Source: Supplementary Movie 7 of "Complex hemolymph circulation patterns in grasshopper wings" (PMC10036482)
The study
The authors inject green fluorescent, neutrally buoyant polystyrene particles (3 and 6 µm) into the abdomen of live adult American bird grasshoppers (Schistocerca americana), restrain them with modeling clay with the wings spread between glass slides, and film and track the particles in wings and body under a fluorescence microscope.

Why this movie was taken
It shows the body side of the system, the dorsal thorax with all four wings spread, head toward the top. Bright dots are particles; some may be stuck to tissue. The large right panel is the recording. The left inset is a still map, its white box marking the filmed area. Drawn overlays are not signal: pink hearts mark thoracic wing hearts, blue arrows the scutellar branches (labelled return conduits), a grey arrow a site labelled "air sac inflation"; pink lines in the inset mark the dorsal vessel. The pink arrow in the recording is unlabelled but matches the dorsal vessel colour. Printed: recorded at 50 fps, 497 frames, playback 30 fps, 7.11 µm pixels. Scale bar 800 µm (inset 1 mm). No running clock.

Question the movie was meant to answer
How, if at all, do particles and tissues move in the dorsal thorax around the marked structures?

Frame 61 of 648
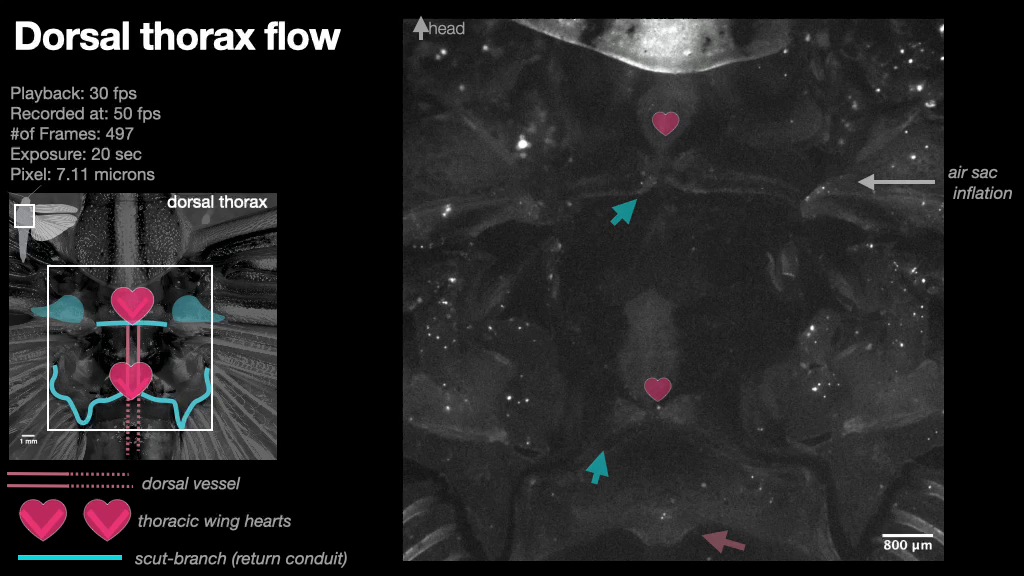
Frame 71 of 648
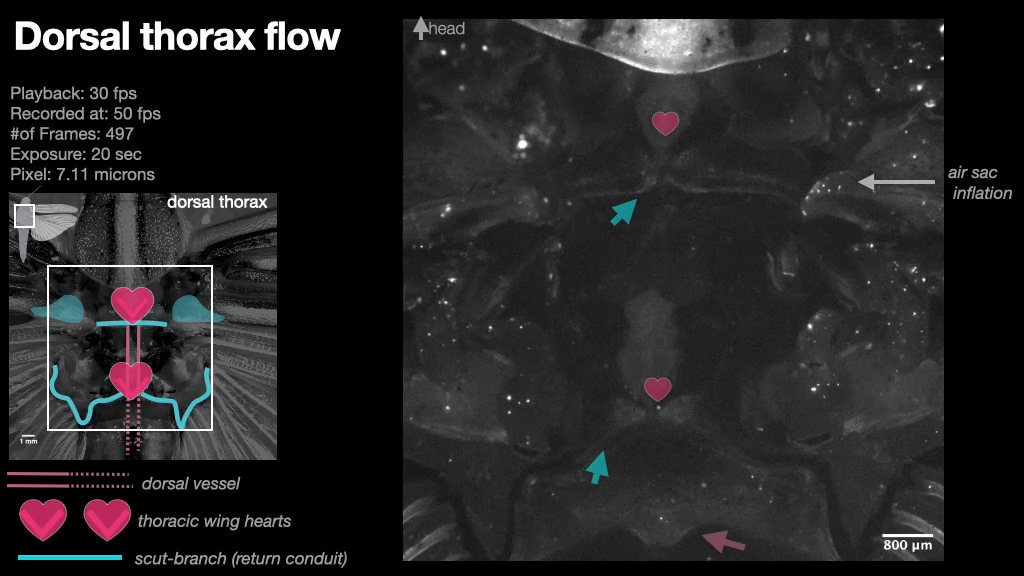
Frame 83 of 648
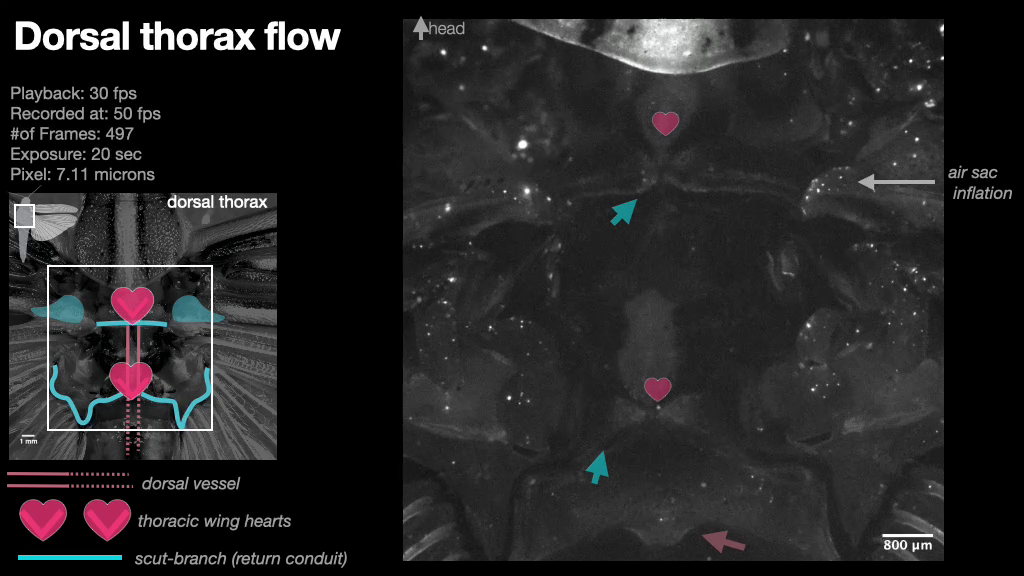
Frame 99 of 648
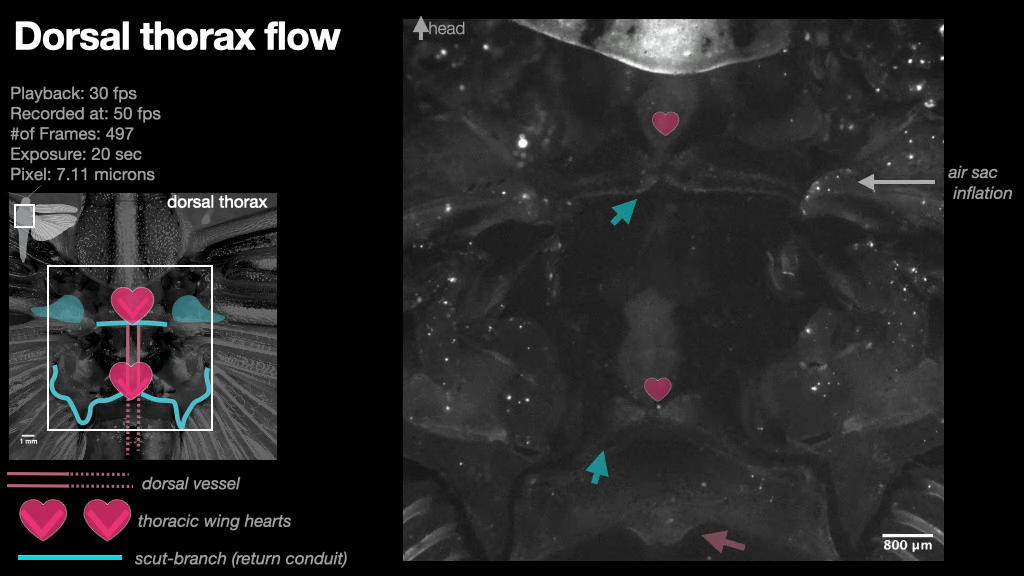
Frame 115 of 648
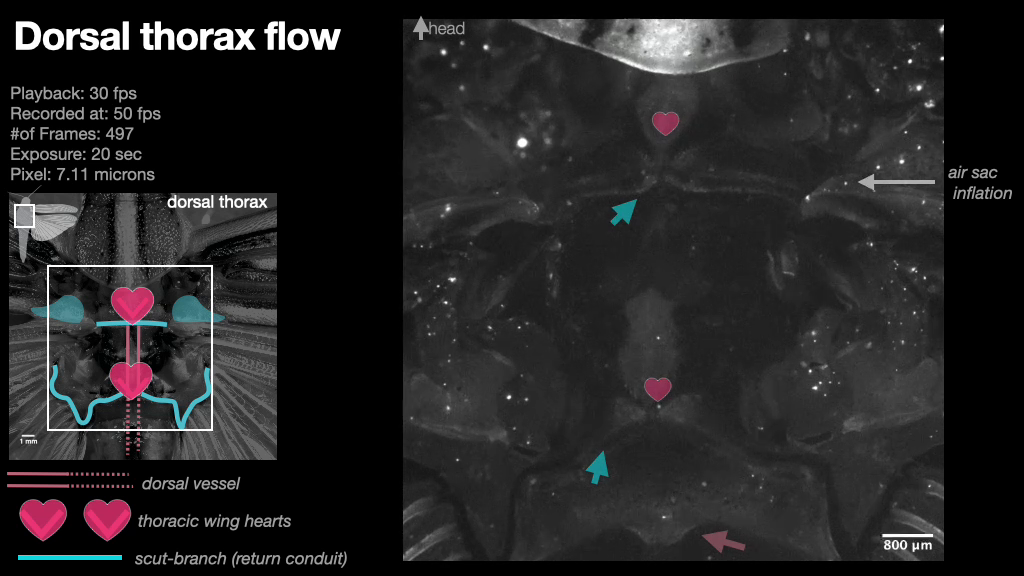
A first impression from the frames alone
The return conduits beat at a steady rate that continues while the forewing-base lobes are motionless. Seen: conduit particles step at about 1.1, 2.3, 3.6, 4.6, 5.9, 7.1, 8.4 and 9.7 s. The steps at 5.9, 7.1 and 8.4 s fall in the long hold, when the marked lobe is nearly still. The others fall during filling, emptying or a turn of the lobe. Inference: a pump separate from the lobe movement drives return flow. Lobe pressure may add to a step but is not needed for one. Restrained animal, one recording and few tracers limit the claim.

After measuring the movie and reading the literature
Wing blood return steps on while lobes hold
In one restrained grasshopper, blood returning from the wings moves in steps about every 1.2 seconds, in time with a rocking bright spot at the main heart vessel, and three of three expected steps still occur while the wing-base lobes hold nearly still.

Tests that could not be run come first: nobody stopped the breathing or the heart, the abdomen is mostly out of view, and this is one animal. Cause is therefore inferred.

Does blood return from a resting grasshopper's wings because a heart pulls it, or because breathing squeezes it? Here the wing-base lobes rise and fall irregularly, then hold from about 5.5 to 9.5 s. The return conduits do not pause: three of three expected steps occur in the hold.

A posterior-conduit tracer makes seven steps, 1.21 ± 0.05 s apart. It runs forward about 200 µm, slips back, rests, and ends 110-150 µm nearer the body. In the right forward conduit four of five steps are clear and simultaneous; at 4.6 s that tracer barely moved. Left forward tracers step too but leave view before the hold.

The file itself refreshes every 60 frames, 1.20 s, and even the still inset flickers then. That near-match does not make the steps: they pass through many positions, recoil, and leave particles displaced. A nearby hindwing-loop tracer glides across refreshes unaffected, and Movies 6 and 8 pulse away from their refresh rates.

In the hold the marked-lobe patch travels no more than 8 µm. None of four lobe traces moves with the steps beyond chance. Three of 24 other tissue traces do, by 1.6-3.2 µm, more than the one or so expected, so a tiny body movement is not excluded.

At the dorsal vessel site a bright cluster rocks every 1.21 ± 0.03 s without advancing. The conduit's forward-most point follows by 0.66 ± 0.05 s in seven of seven beats. Its flicks were read by eye and lie near a second compression change, so their exact timing is less secure. The simplest reading is that the heart and its wing hearts drive the return once per beat; that the cluster is the vessel and the beat the cause is untested.

Movie 8 shows a 0.71 Hz heart-site rhythm between breathing jerks, and four of five conduit bursts outside them. Movie 6 agrees in the forewing (~0.7 Hz) but its hindwing anal veins are less regular.

The source paper reports conduit pulsing at a mean 0.64 Hz and irregular hinge flow. PMC2672055 found a similar rate and waveform in this species' heart, with air sacs apparently independent. What remains new is the wing conduits stepping through a lobe hold, and their 1:1 beat with the vessel site, against pooled rates of 0.64 and 2.1 Hz.

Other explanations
1) Compression artefact. The file refreshes every 60 frames (1.20 s), with a second quality change about 32 frames later, also visible in the motionless inset; nearly the beat period. Against: most steps start before the refresh and pass through many positions with recoil; displacement persists; the loop tracer shows no refresh-phase effect (≤0.16 px); Movies 6 and 8 have 60-frame refreshes but pulse off that rate. For: flick minus refresh stays at 0.64-0.72 s in 8 of 8 beats, near the second change, though the flick takes 3-4 decoded frames. About 3% for the conduit steps, 10% for exact flick timing.
2) Small body movement drives each step. 0 of 4 lobe traces locked, but 3 of 24 tissue traces did, at 1.6-3.2 µm; such movement could equally be caused by the heart. About 8%.
3) Unseen abdominal pumping at 0.83 Hz that spares the lobes. Abdomen mostly out of view; not excluded. About 10%.
4) Separate wing hearts entrained to one beat cannot be told from one shared pump.

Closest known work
Nearest opened: PMC2672055 (opened by keyword), x-ray of the S. americana abdominal heart: 0.92 Hz, forward flow, some backflow, then rest; air-sac compressions apparently independent of the heart and a trachea not phase-locked, though patterns both synchronous and asynchronous with heartbeat occurred. Same species, rate, waveform and dissociation; differs in site. PMC10036482 (opened): source; same conduit pulsing and attribution, but pooled. What is left as new: the wing return conduits themselves stepping through a lobe hold, and their 1:1 timing with the vessel site. PMC2944847 (abstract only): mosquito heart and abdominal contractions. PMC6863954 (abstract only): cricket ventilation, not circulation.

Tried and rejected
Whole-frame difference peaks every 1.20 s are compression refreshes and were not used. A single-particle brightness trace in Movie 8 failed and was replaced by principal components in quiet stretches; only the first (26% of variance) peaks sharply at 0.71 Hz, the next two at 0.60 and 0.74. Automatic threshold crossing of the vessel cluster was too noisy (19 crossings); flicks were read by eye, backed by the spectrum. My earlier statement that the tissue traces were at chance was too generous and is corrected to 3 of 24. Movies 1-5 were not opened.

